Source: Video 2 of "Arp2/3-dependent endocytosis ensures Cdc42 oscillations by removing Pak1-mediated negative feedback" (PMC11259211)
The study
The authors use live imaging, drugs, mutants and mathematical models in the rod-shaped fission yeast Schizosaccharomyces pombe, which grows from its two cell ends, to ask how actin structures and membrane trafficking relate to the activity of the polarity GTPase Cdc42. Earlier work had reported that active Cdc42 at the two ends varies periodically.

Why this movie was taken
It is the drug-treated counterpart of a DMSO control movie. The cell expresses CRIB-3xGFP, a fluorescent probe for active Cdc42, and is treated with 100 µM CK-666, an inhibitor of the Arp2/3 complex, which nucleates branched actin. Single panel, one cell lying roughly horizontally; greyscale that appears inverted, so darker should mean more probe. Laser scanning confocal, one image per minute for 1 h, played at 7 frames per second; the printed clock (h:min:s) runs from 00:00:00 to 00:59:00. No scale bar is visible in the frames supplied.

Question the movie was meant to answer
Where is active Cdc42 in a cell treated with CK-666, and how does its level at each of the two ends behave over an hour?

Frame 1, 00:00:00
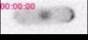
A fission yeast cell decides where to grow by switching on Cdc42 at the plasma membrane of its ends. From other work, the GEFs Scd1 and Gef1 load Cdc42 with GTP, scaffold-based positive feedback concentrates it, and GAPs restrain it along the sides. Active Cdc42 then directs formin-built actin cables and exocytosis to the tip, while Arp2/3 builds the branched actin patches that drive endocytosis there. In untreated cells, active Cdc42 rises and falls at each end over minutes, often in opposition, as if the ends compete for a shared pool and delayed negative feedback limits each cap. CK-666 tests whether branched actin, and probably the endocytosis it powers, contributes to that cycle.

At clock zero this cell is strongly asymmetric. CRIB-3xGFP lines one end as a membrane crescent, densest in a patch slightly off the pole, while the opposite end barely exceeds the cytoplasm. The diffuse mid-cell signal is probably the nucleus, where CRIB probes are known to accumulate, so I don't read it as Cdc42 activity or a division site. One frame cannot tell whether the weak end is dormant, as in a cell growing from one end, in the low phase of an oscillation, or already altered by the drug.

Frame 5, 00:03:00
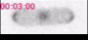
The cell takes its dominant Cdc42 cap apart within about two minutes and builds one at the end that had been quiet, so that end was not dormant. CRIB-3xGFP at the first end weakens slightly by minute 1, then falls to a faint rim by minute 2, just as the opposite pole gains its first small patch. By minute 3 that patch is a clear crescent, and the first end has partly recovered on one flank, leaving both ends moderately active.

The signal persisting in the presumed nucleus argues against bleaching, though a slight focus change could exaggerate the dip. So fast a loss probably reflects GTP hydrolysis outpacing GEF activity, perhaps through Pak1-dependent negative feedback, with freed Cdc42 regulators becoming available to the other end. The early handover fits competition, but the later joint rise shows the ends are not strictly reciprocal. Cdc42 can still switch in CK-666; one exchange cannot reveal whether its rhythm is normal.

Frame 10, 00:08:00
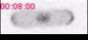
Active Cdc42 swings back to the first end and then begins to return to the other. By minute 4, CRIB-3xGFP at the first end has jumped from a partial flank signal to a strong crescent, while the second end's new cap fades, leaving only faint traces through minutes 5 to 7. The first end stays dominant, its cap drawing into a compact patch and then leaning to one flank. By minute 8 that cap is weaker and spread thinly around the tip, just as the second end rebuilds a modest crescent.

These opposite changes are hard to explain by bleaching or uniform probe loss, and they strengthen the case for competition over shared Cdc42 activators; the joint activity at minute 3 now looks like a handover. The second end's return after about five minutes resembles the period reported for untreated cells, but this is barely one cycle. Delayed negative feedback apparently still operates here, though the frames cannot show how fully Arp2/3 is inhibited.

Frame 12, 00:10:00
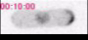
The second end loses this round: its new Cdc42 cap collapses before maturing, and the first end regains dominance without having switched off. By minute 9, CRIB-3xGFP at the second end has shrunk to a small off-pole spot, while the first end's cap spreads more evenly around the tip. By minute 10 the spot has nearly gone and the first end has built a dense patch on one side of its pole, with a weaker arm along the other. Most of its gain comes in that last minute.

Positive feedback probably amplified a small advantage at the first end, with Scd1-containing complexes released from the failing cap possibly contributing. The off-centre patch suggests that activation zones also compete within a tip. My earlier five-minute comparison now looks premature, because the second end's return was only a brief, weak pulse. Exchange continues in CK-666, but so far it is uneven, favouring the first end; without the control, I can't attribute that bias to Arp2/3 inhibition.

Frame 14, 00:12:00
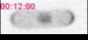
The first end's Cdc42 cap peaks and then loses about half its strength within a minute, and the second end switches on as it falls. At minute 11 CRIB-3xGFP is at its densest so far at the first end, its patch having moved from one side onto the pole, while the second end is essentially silent. By minute 12 that cap has thinned to a rim with a polar focus, and a crescent spans the second tip, though the first end is still about twice as strong, so dominance has not yet changed hands.

A collapse straight after the peak is what delayed negative feedback predicts: high Cdc42-GTP probably recruits its own inhibition, perhaps through Pak1, and frees activators for the rival end. One-minute sampling cannot show whether loss preceded gain. A tilt or focus shift might exaggerate the drop, but would not readily create the new crescent.

The second end has now risen near minutes 3, 8 and 12, so repeated switching persists in CK-666, though its pulses vary too much to call it a regular rhythm.

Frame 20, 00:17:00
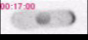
The second end fails again to hold its Cdc42 cap, and the first end recaptures activity within about a minute. At minute 13 the ends are level: CRIB-3xGFP gathers into a compact patch at the second pole while the first end thins to a patchy arc along one flank. By minute 14 the first end carries a very dense cap and the second has faded to a trace. So abrupt a gain fits self-amplifying GEF recruitment once inhibition at the first end relaxes.

At minute 15 the first cap is still very dense, its peak now shifted across the pole as if activation zones within the tip also compete, yet the second end regains a thin crescent. A strong cap therefore does not always silence its rival; perhaps enough activators remain for both. From minute 16 both weaken: the first spreads into a more even crescent, and the second dwindles to almost nothing by minute 17. Shared inhibition, or a slight focus change, could lower both. Partial loss at the first end does not hand activity to the second this time, and dominance still favours the first.

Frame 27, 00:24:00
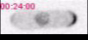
The first end rebuilds its Cdc42 cap, partly surrenders it, then recovers it, while the second end manages only a weak pulse. By minute 18 the first end has regained a dense polar focus with arms along both flanks, so its weakening at minute 17 was a shallow dip, not a handover. The cap thins clearly by minute 20, and CRIB-3xGFP marks a faint crescent at the second end that is clearer at minute 22, when the first end is weakest. The first end then recovers as a compact patch by minute 23 and a broad, dense crescent by minute 24, as its rival fades.

The opposite changes again fit competition. The second end's weak gain suggests that the first cap, never fully dismantled, keeps enough activators to reamplify once negative feedback relaxes. Its tip also advances slightly while the presumed nucleus does not follow, perhaps reflecting growth, though rotation or focus could contribute. Fluctuation persists in CK-666, irregular and biased toward the first end.

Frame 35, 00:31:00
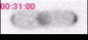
The first end holds its longest dominance so far, then loses part of its Cdc42 cap before the second end builds a crescent. From minute 24 to 28 CRIB-3xGFP stays dense there, apart from a dip at minute 26, and reaches its highest level yet at minutes 27 and 28. Its peak wanders, leaning to one flank at minute 25, tightening onto the pole by minute 27 and sliding to the other side by minute 28, as if activation zones keep competing within the tip. The second end stays almost blank. By minute 30 the first cap has lost about two fifths of its peak strength, yet its rival is still silent; only at minute 31 does a modest crescent appear there, while the first end barely changes and remains more than twice as strong.

At minute 12 I could not order loss and gain. Here loss comes first, so the rival's rise probably did not cause it. Local negative feedback more likely weakened the cap, and freed activators then let the second end reamplify, though a focus change could hide a faint early crescent. Pulsing thus persists half an hour into this CK-666 recording, without a change of dominant end.

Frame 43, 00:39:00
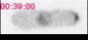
The two ends now rise and fall partly together, with the first end rising much higher. The first end amplifies its Cdc42 cap into a very dense patch at minute 32 while the second keeps a thin crescent. Both then collapse: by minute 34 the first retains only a broad, weak rim, at about two fifths of its minute-32 peak, and the second is blank. Both recover by minute 36, the first with two foci along its rim. The second holds its crescent through minute 37, then fades as the first gathers CRIB-3xGFP into one compact polar patch by minute 39.

The joint low is not a simple handover: negative feedback probably acts at both caps, and freed activators may sit in the cytoplasm before either end recaptures them. A focus change could deepen it, though the presumed nucleus keeps its signal. The return to opposite changes after minute 37 shows that competition has not disappeared. The two foci becoming one fit winner-take-all competition within a tip.

The first end's recovery is only partial: its minute-39 patch is well below the peaks it reached at minutes 27, 28 and 32, a larger drop than the presumed nucleus or cytoplasm shows, so probe loss alone is unlikely to explain it.

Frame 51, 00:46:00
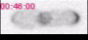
The first end keeps its Cdc42 cap throughout this interval and redistributes activity within it instead of dismantling it. CRIB-3xGFP shifts from the compact polar patch onto one flank by minute 40, dips and spreads at minute 41, lines both sides by minute 42, refocuses at the pole by minute 43, weakens modestly by minute 45 and rebuilds as a broad, dense crescent by minute 46. Positive feedback probably keeps renewing the cap while local inhibition or competition shifts its strongest zone.

The second end gains only a thin crescent, clearest at minute 41 just as the first end dips, which fits competition for activators. It fades by minute 45 and shows a weak one again at minute 46. Both ends are low together at minute 45 and rise together at minute 46, which simple transfer of activators does not explain; a slight focus change could contribute to so small a shared change. Forty-six minutes into this CK-666 recording, Cdc42 activity remains dynamic, but here it fluctuates without a change of dominant end.

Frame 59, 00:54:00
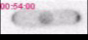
The second end, nearly silent at minute 51, becomes a real competitor again, building one of its strongest Cdc42 caps in a long while by minute 53, but it does not take over. The first end's crescent leans to one flank at minute 47, weakens and breaks up by minute 49, then jumps to a dense polar focus at minute 50 and is a weaker, broad cap a minute later. Only after that loss does CRIB-3xGFP form a clear crescent at the second tip, about level with the first. By minute 54 the first end has gathered a compact polar patch while its rival thins without vanishing.

Loss before gain again fits negative feedback at the first end probably freeing activators for the second; renewed positive feedback then tips the balance back. A tilt or focus shift may sharpen the second tip, but would not easily explain its fall by minute 54. Late in this CK-666 recording, both ends can still activate Cdc42, in irregular pulses that favour the first.

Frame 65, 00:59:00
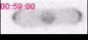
The first end dismantles its Cdc42 cap over about two minutes, and both ends then reactivate together, leaving the cell nearly balanced as the recording ends. CRIB-3xGFP spreads from the compact polar patch into a broad, dense crescent by minute 56 while the second end goes almost blank. The first cap then leans to one flank at minute 57 and breaks into two weak foci by minute 58, with its rival still silent. By minute 59 the second end has a dense off-pole patch, and the first has rebuilt a crescent strongest on the opposite flank.

Loss again precedes gain, so negative feedback probably freed activators that both tips then recaptured; local inhibition may explain the flank change. The cell tilts slightly, which might exaggerate these changes but would not easily create the new patch.

Across this CK-666 hour, active Cdc42 stays at the ends and keeps fluctuating, irregularly and mostly favouring the first end. Whether Arp2/3 inhibition altered its timing or amplitude requires measurement against the DMSO control.

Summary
Fission yeast choose where to grow by concentrating active Cdc42 at their ends. From other work, positive feedback through GEFs and scaffold builds each cap, the ends compete for limiting activators, and delayed inhibition, for which Pak1 and tip GAPs have been proposed, weakens it (PMC7464287). In this CK-666-treated cell, CRIB-3xGFP stays at the tips, apart from a mid-cell pool that is probably nuclear, where this probe is known to appear (PMC7565336). The first end starts dominant, collapses by minute 2 as the second activates, and recovers by minute 4. Further pulses at the second end, near minutes 8, 13, 15, 20 to 22, 31, 37 and 41, fail to hold. The first end carries its densest caps between minutes 10 and 32, both ends are low at minute 34, and the first then stays active at a lower level while its peak moves within the tip. The second end competes strongly at minute 53, and after the first cap breaks up at minute 58, both ends are active at 59.

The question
Active Cdc42 is at the cell ends, with no sustained cap along the sides. The first end is usually higher, fluctuating between dense caps (minutes 11, 18, 24, 27 to 28, 32) and weak rims (2, 13, 34, 58). Its mean peak is about 30% lower after minute 32, more than the dimming of cytoplasm or nucleus. The second end typically has about a quarter of its rival's peak; it leads at minute 3, draws level at 2 and 13, and comes close at 53 and 59. The ends tend to change oppositely (correlation about -0.35), clearly in the first half hour but weakly afterwards, and I find no steady period. In the DMSO control cell the weaker end leads or matches its rival in about a quarter of frames, so this cell is more one-sided; with one cell each, sampled every minute and with some tilt, that cannot be assigned to CK-666.

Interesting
First, the first end's cap changes shape and position, from broad crescent (minute 24) to compact patch (39) to flank-biased arc (59). Activation zones may compete within a tip. I am fairly sure of the changes, less of the cause; faster z-stacks with Scd1 and Pak1 markers would test it.

Second, loss at one end does not always bring gain at the other; both are low at minute 34. Perhaps inhibitors linger at a tip after its cap falls, and endocytosis normally helps clear them. This is speculative, though cells lacking the endocytic protein Eng2 also have weaker Cdc42 caps and altered oscillation (PMC8429772). Imaging Pak1 with CRIB, with and without CK-666 or in endocytosis mutants, would test it.

Third, the cell lengthens by about 14%, nearly all at the first end, the one with more active Cdc42. The presumed nucleus, left behind the midpoint from about minute 24 to 52, is central again by minute 59. Growth therefore appears to continue in CK-666 on the side that holds most active Cdc42, and nuclear centring may too. The elongation is clear even between moments when the first cap is weak; the nuclear shift is less certain because of tilt. Wall-scar, nuclear-envelope and microtubule markers would test it.

